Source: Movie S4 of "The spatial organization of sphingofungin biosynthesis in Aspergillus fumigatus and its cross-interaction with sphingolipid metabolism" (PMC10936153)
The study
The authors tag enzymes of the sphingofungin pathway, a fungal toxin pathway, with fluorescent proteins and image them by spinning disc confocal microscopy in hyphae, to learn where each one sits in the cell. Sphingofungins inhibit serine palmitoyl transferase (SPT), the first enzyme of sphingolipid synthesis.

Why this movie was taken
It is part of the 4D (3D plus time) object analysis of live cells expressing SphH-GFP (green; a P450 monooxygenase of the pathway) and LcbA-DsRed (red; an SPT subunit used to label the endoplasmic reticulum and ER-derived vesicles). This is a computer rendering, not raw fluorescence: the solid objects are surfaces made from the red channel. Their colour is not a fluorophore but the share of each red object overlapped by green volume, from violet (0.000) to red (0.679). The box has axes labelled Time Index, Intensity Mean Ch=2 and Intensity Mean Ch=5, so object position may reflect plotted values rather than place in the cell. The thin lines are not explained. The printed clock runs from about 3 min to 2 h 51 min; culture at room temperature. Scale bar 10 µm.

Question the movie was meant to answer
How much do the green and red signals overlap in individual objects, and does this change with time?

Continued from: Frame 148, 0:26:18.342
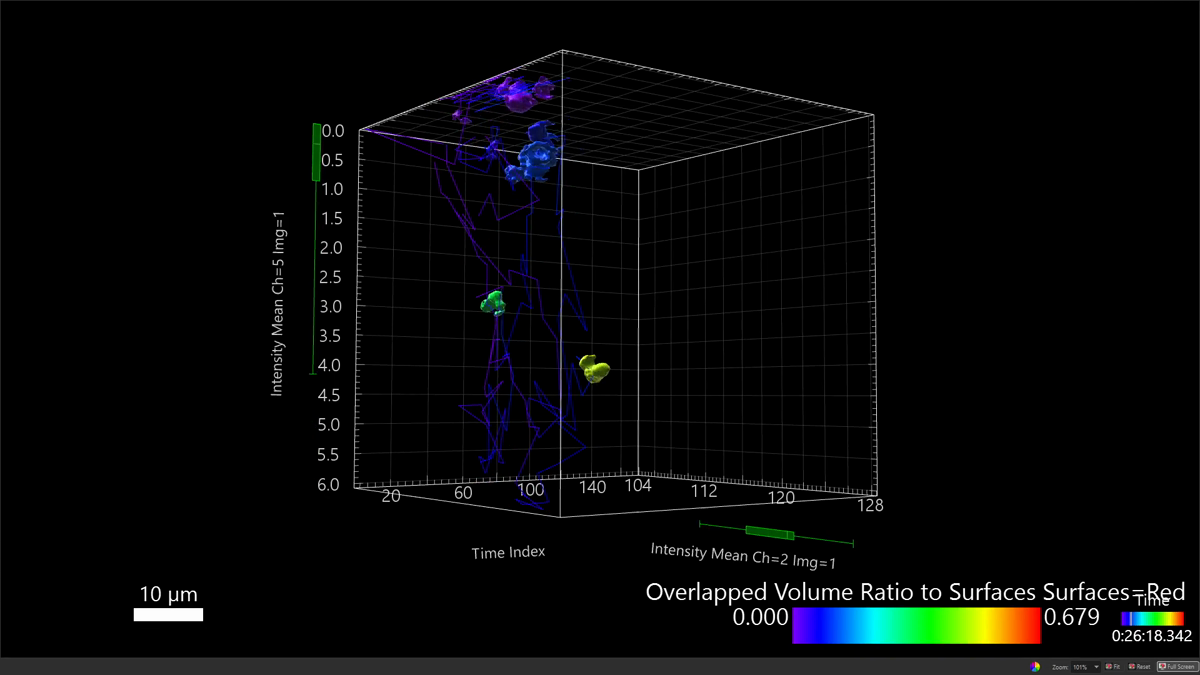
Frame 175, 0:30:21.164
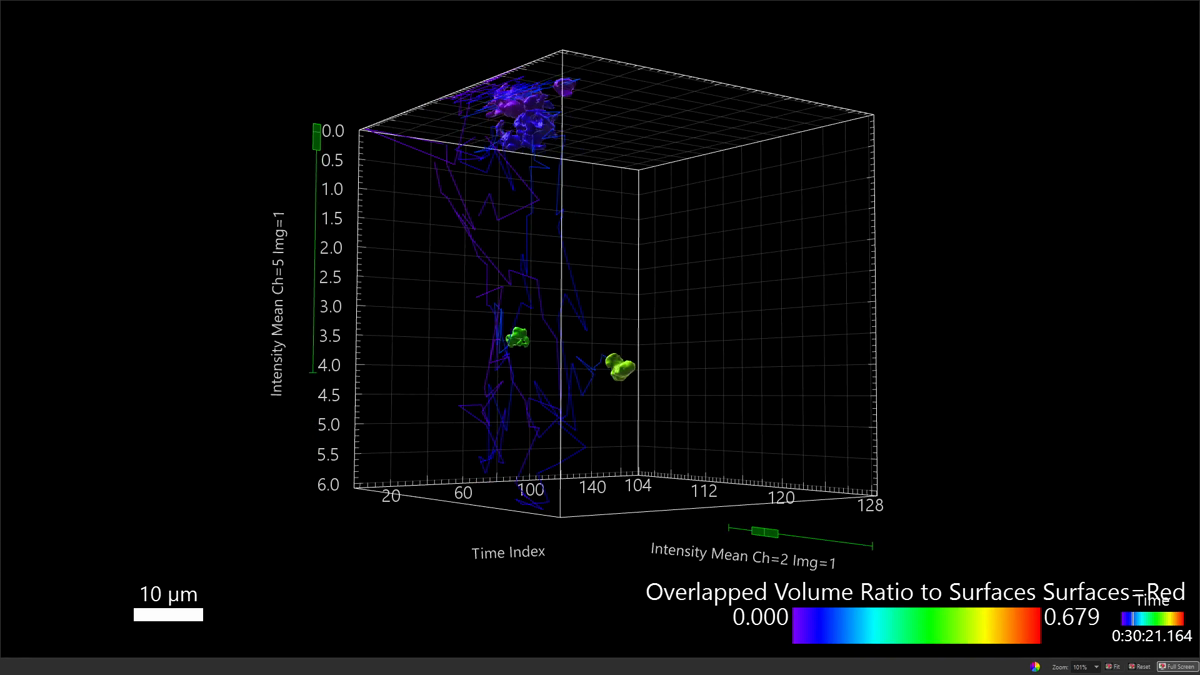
SphH now seems largely confined to two compact LcbA compartments, while the intermediate membranes join the SphH-poor ones. The large lobed compartment holds slightly above 0.1 for two minutes, then falls to about 0.05. The two-lobed compartment, which separates from it in the plot partway through, also ends near 0.05. Neither spreads obviously, so dilution by added ER explains this poorly. SphH leaving or being replaced by SphH-poor membrane fits better, but GFP signal slipping below threshold would hit these weak compartments first.

The richest compartment stays near 0.5 with its lobes intact, so SphH is probably stably retained there, and general fading or defocus is less likely. Its neighbour alternates between about 0.35 and 0.4 from minute to minute and ends just under 0.4. Its earlier fall has therefore stopped, and net degradation is not required to explain it; swings this small may partly reflect threshold noise. The SphH-free compartments stay near zero.

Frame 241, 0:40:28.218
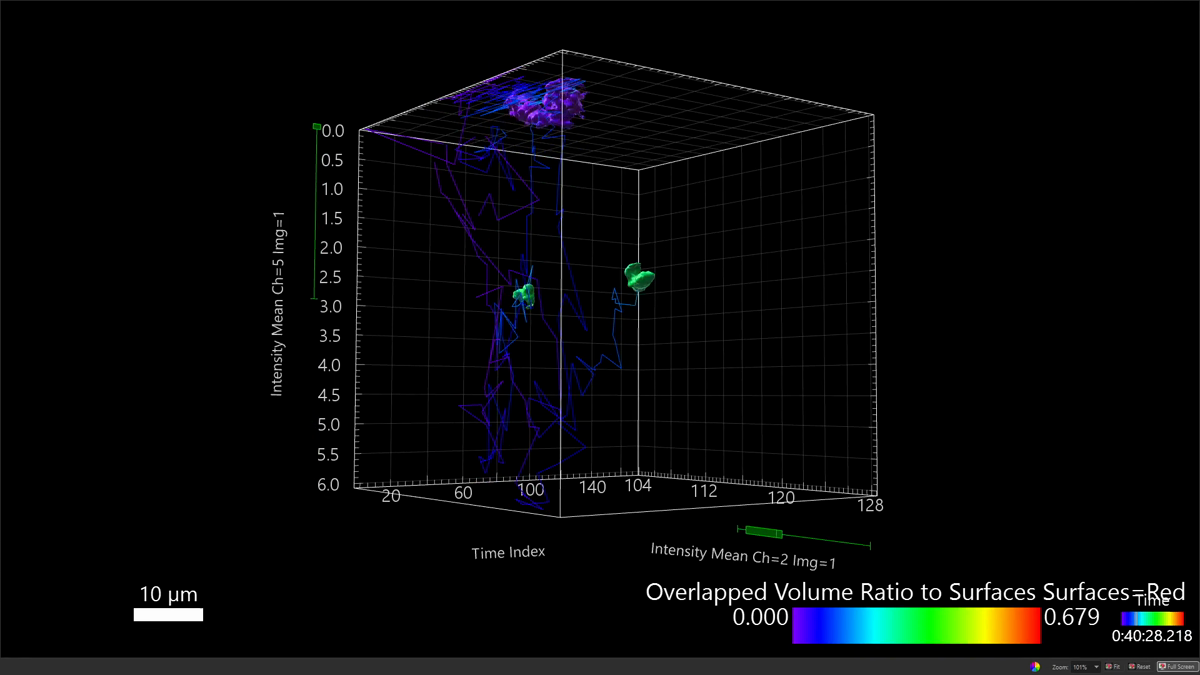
SphH now loses share in the compartment that had seemed to hold it best, so I was wrong at 30 minutes to infer stable retention there. That LcbA compartment falls from about 0.46 to 0.34 within five minutes, stays level near 0.36 for roughly four, then slips to about 0.3. It keeps its lobes and size, so dilution by added SphH-poor ER is unlikely. SphH could be leaving, or being degraded faster than it is replaced.

Its neighbour drops from about 0.4 to 0.26 by 33 minutes, regains about 0.37 a minute later, and ends near 0.26. Such reversals suggest exchange of SphH, or threshold noise, on top of a slower decline. The large lobed compartment also drifts toward zero.

With loss now in every compartment that held SphH, gradual photobleaching or dimming of SphH-GFP becomes more plausible than I allowed. Even so, the two compact compartments remain distinct from the SphH-poor ER, so unequal distribution persists.

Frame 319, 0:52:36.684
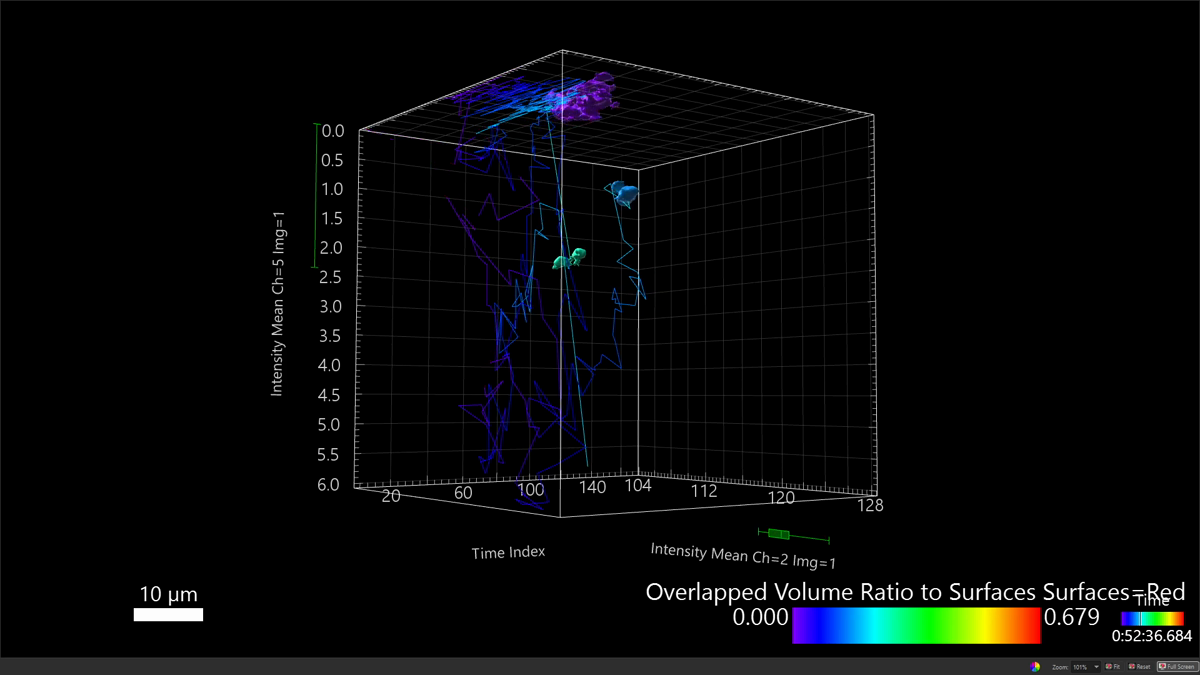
SphH drains from both compact LcbA compartments, and then shows up briefly at a high share in a small body elsewhere. The neighbour loses share first, from about 0.26 to 0.15 by 46 minutes. Between 47:33 and 48:33 it drops out of view and the richest compartment halves in the same minute, from about 0.25 to 0.14, staying near that value. The richest keeps its size, so SphH exit, turnover or a GFP drop fits better than dilution by added ER. Because two compartments change together, a shared cause such as defocus is plausible for that step.

At 51:36 a small body with about 0.63 overlap appears for a single time point, as high as any compartment in the early peak, on a track that starts at the zero level. A minute later it is gone and a small two-lobed body carries about 0.25. These could be one compartment first outlined only at a SphH-bearing core, the old neighbour detected again, or ER-derived membrane newly enriched in SphH; the tracks do not settle this. One time point in so small a volume is not evidence of recruitment. Their signal does weaken uniform photobleaching as the sole cause of the decline, although bleaching may contribute. The SphH-poor compartments remain near zero, so SphH is still unevenly distributed, but no compartment has kept a high share throughout.

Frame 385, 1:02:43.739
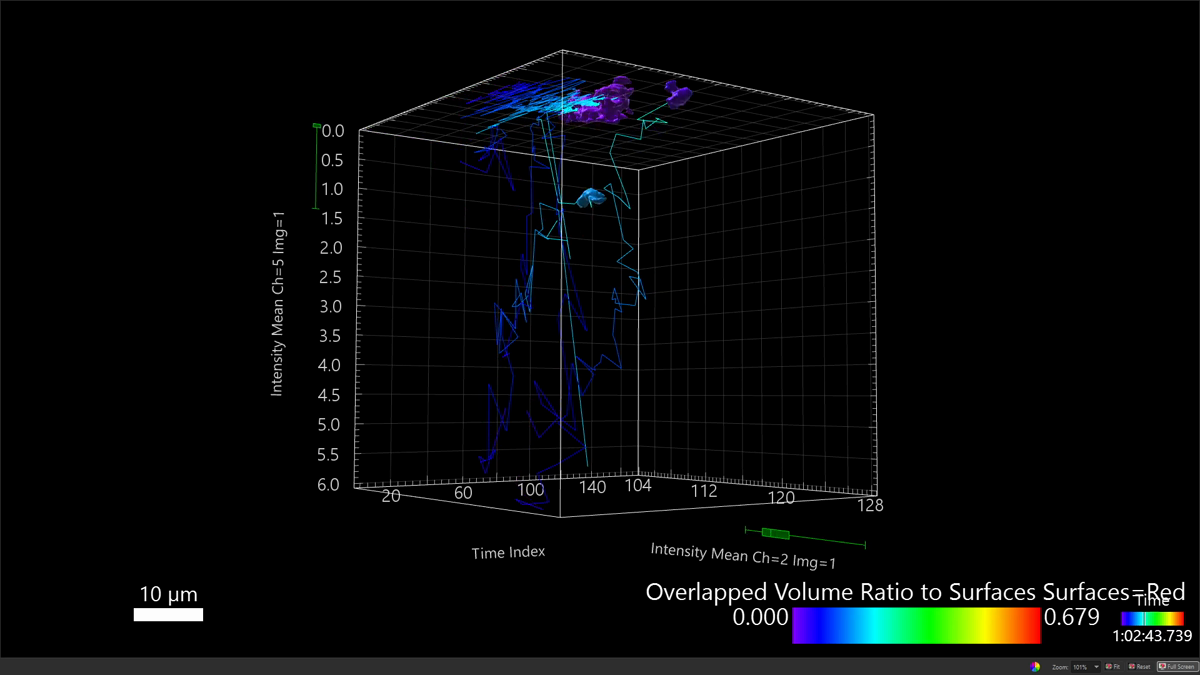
SphH is now nearly gone from the compact LcbA compartment that was once the richest. Its share falls from just under 0.2 to about 0.1 in the first minute, then more slowly to below 0.05, while the LcbA-marked body itself persists. The ER marker staying while SphH overlap disappears fits exit or turnover of SphH, or GFP dimming below threshold, better than loss of the membrane.

The two-lobed compartment slides from about 0.3 to just over 0.2 by 55 minutes and is not seen among the SphH-bearing objects at 57 minutes. A body with roughly 0.17 appears a minute later and stays near that value. Its track seems to come from the zero-overlap level, where a small separate object sits at 57 minutes. If the tracking is right, this membrane briefly lost all detected SphH and regained it, probably because weak GFP flickered across threshold. My 52-minute idea of newly enriched membrane is therefore less likely. Detected SphH is now largely limited to this one compartment.

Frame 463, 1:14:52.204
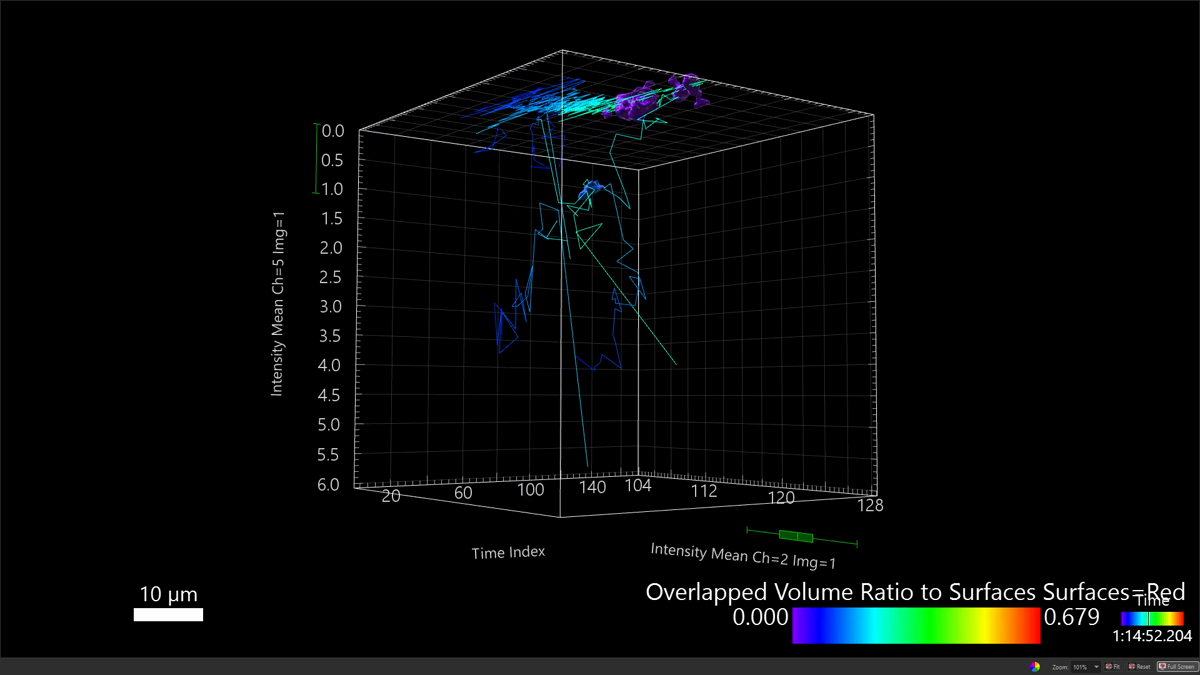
SphH is now detected in a single small LcbA compartment, and its share there rises briefly before falling. The compartment goes from about 0.17 to 0.2 in the first minute and is then not visible at 1:06, when a tiny round body with about 0.45 overlap is the only SphH-bearing object. By 1:08 an elongated body is back near 0.2, and it slips to about 0.1 by 1:12 and stays there. A track links the tiny body to this later one but not clearly to the earlier one, so continuity is uncertain.

A vesicle briefly rich in SphH is possible. However, so small a volume gives a high share easily, and the LcbA surface may simply have shrunk to a core that still overlapped GFP, so I would not call this recruitment.

The SphH-free membranes change shape: the smaller becomes larger and lobed while the large one shrinks. ER may be redistributing between them, or being outlined differently, but neither gains SphH, so this remodelling does not by itself bring the enzyme in.

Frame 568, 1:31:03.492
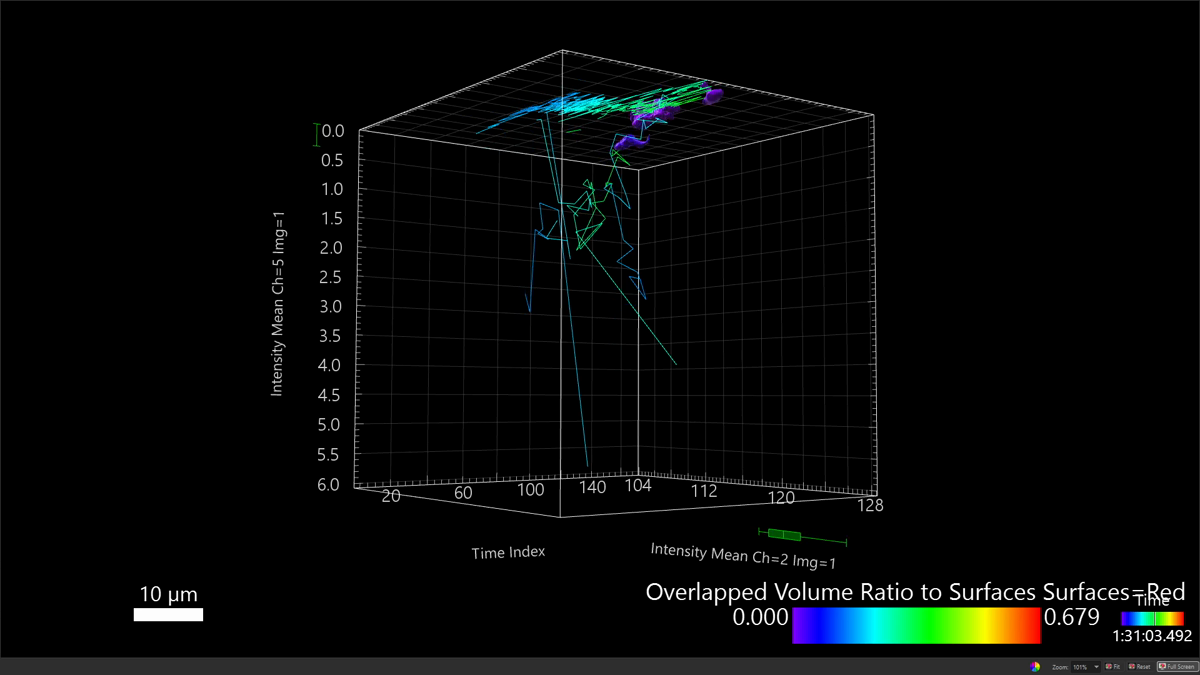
SphH rises once more on the last LcbA compartment that carried it, then becomes almost undetectable, so the overlap is close to lost across all the membranes shown. The share climbs from about 0.1 to 0.19 at 1:18 as the compartment's outline shrinks by roughly 40%, and is back at 0.13 a minute later as the outline recovers. A high share at the smallest outline suggests that the LcbA surface drew in around a SphH-bearing core, so I would not call it recruitment. The share then falls to below 0.05 by 1:25 and ends near zero. The compartment is again an elongated body of its former size, so SPT-marked membrane persists, and dilution by added ER does not explain the loss. SphH exit or turnover is possible, but SphH-GFP bleaching below threshold is now at least as likely, since no compartment has been spared.

The SphH-free LcbA membranes become smaller overall: the lobed one that had enlarged by 1:15 is compact again by 1:20, so that remodelling was temporary. ER may be retracting, or DsRed may also be dimming. A tiny SphH-free body appears around 1:24 and is gone by 1:27, perhaps a vesicle or a fragment flickering across threshold.

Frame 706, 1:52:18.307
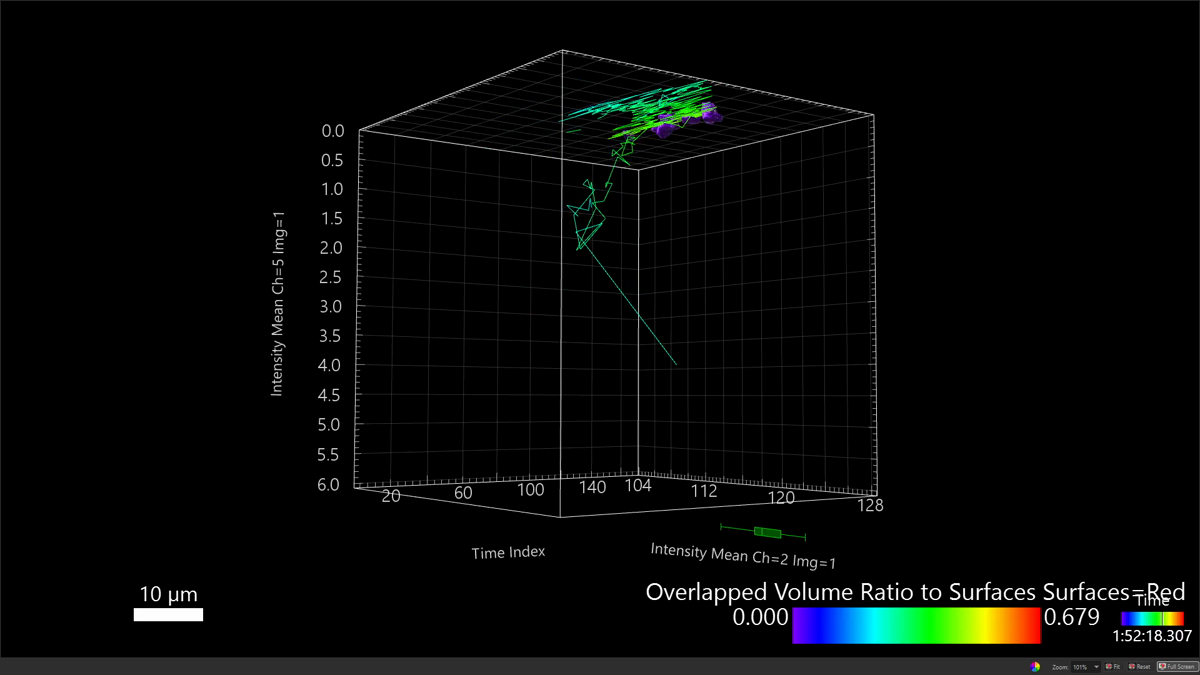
SphH loses its last measurable overlap with LcbA compartments at about 1:44, while some SPT-marked membrane remains. The last compartment to carry overlap lingers as an elongated body just above the zero level until about 1:38. After that its score can hardly be told from zero, but a trace of channel-5 signal, which has followed the overlap score throughout, comes and goes at about 0.2 or less until 1:44. From 1:45 to 1:52 there is none, so the earlier rebounds have stopped.

Loss from every compartment is what cumulative SphH-GFP bleaching would produce. Real turnover or movement of SphH into membranes lacking LcbA would look similar, and the overlap score cannot separate these. Zero overlap is not proof that the enzyme is absent: in the raw recording of the same tagged pair, SphH-GFP dims but still outlines perinuclear ER at the end, and in a companion rendering several LcbA bodies keep SphH to the last time point. Dim GFP falling below threshold is therefore a likely part of this loss.

The LcbA bodies change outline, small SphH-free ones come and go, and together they occupy roughly a third less area by 1:52, although tracks hide part of them. ER retraction or dimming DsRed could each do this; in the raw recording LcbA-DsRed dims as well.

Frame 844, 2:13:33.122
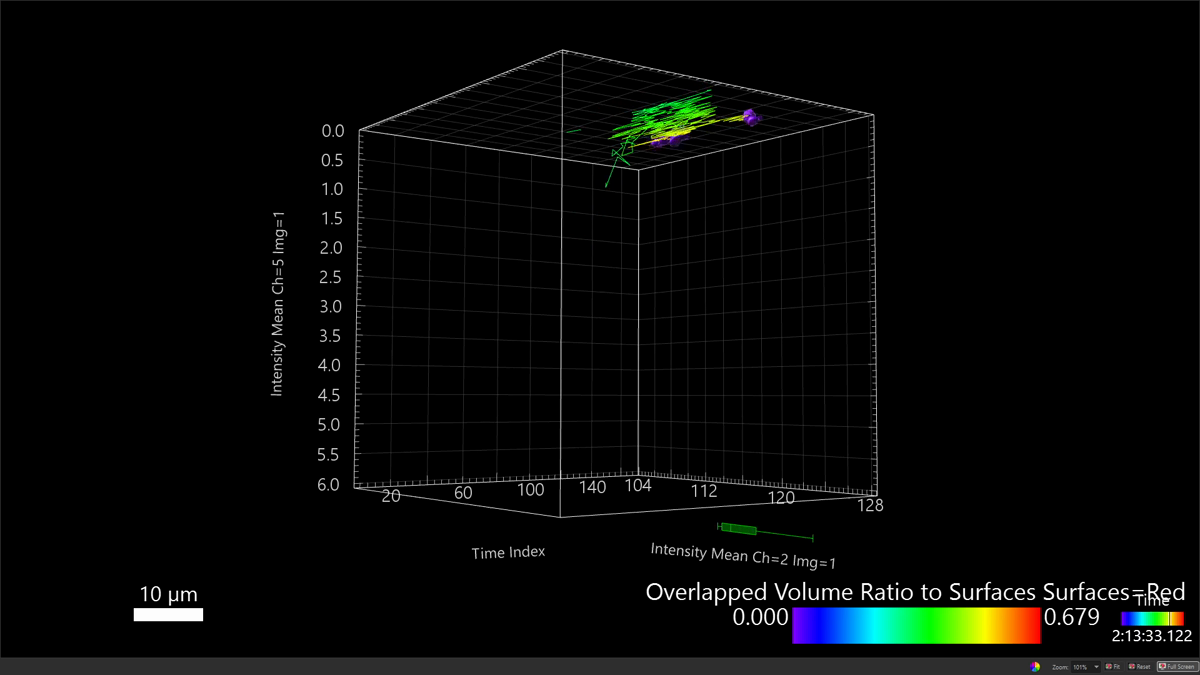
SphH still shares no measurable volume with any LcbA compartment: every body stays at the zero level from 1:52 to 2:13, with no brief recovery. The enzyme has not returned to these membranes in detectable amounts, though accumulated SphH-GFP bleaching remains as likely as real loss.

The LcbA bodies do become unlike one another in mean channel-2 intensity. They are bunched near 2:00, but by 2:06 one compact body stands apart, near 123 against about 115 for the others, and it remains apart. Because forward movement in the plot is partly elapsed time, this is not a vesicle travelling away from the ER. The background does not say which fluorophore channel 2 records, but it is probably DsRed, since SphH-free bodies read zero in channel 5 and still differ in channel 2. One compartment then probably keeps more SPT subunit or stays better in focus while the others dim, which fits the fading of the LcbA marker suggested by the shrinking bodies. The others also look smaller by the end, which retraction of ER or dim edges falling below threshold could explain.

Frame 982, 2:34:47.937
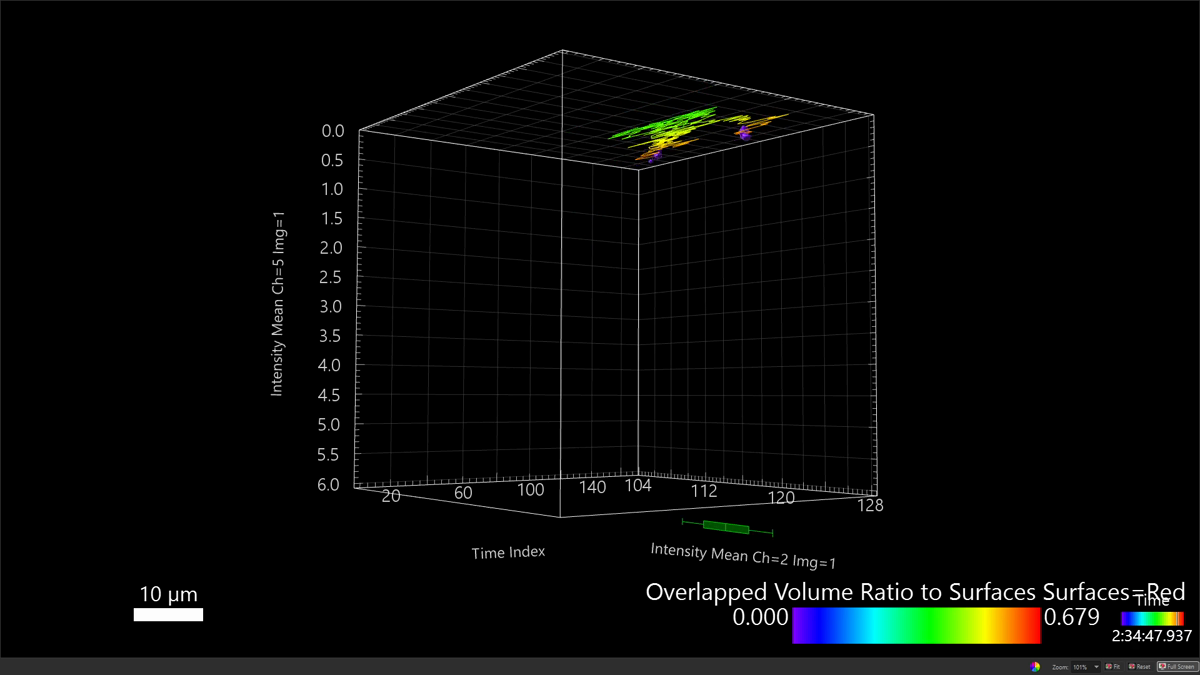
SphH again shares no measurable volume with LcbA membranes, and what changes now is the LcbA compartments themselves. The compact body that stood apart fluctuates in mean channel-2 intensity, is highest soon after 2:20, near 123, and ends near 119, below its 2:13 value. The lower-intensity bodies spread apart around 2:20, then give way to one small body near 109 by 2:34. The separate body also becomes smaller, most clearly after 2:27, and the LcbA surfaces together lose more than half their visible area.

If channel 2 is DsRed, as seems likely, falling intensity in both groups together with smaller surfaces fits marker bleaching, as dim ER edges drop below threshold. Loss of SPT subunit, retraction of ER or focus drift could do the same, so this need not mean the hypha is losing SPT. With fewer, smaller LcbA surfaces left, zero overlap says progressively less about where SphH is.

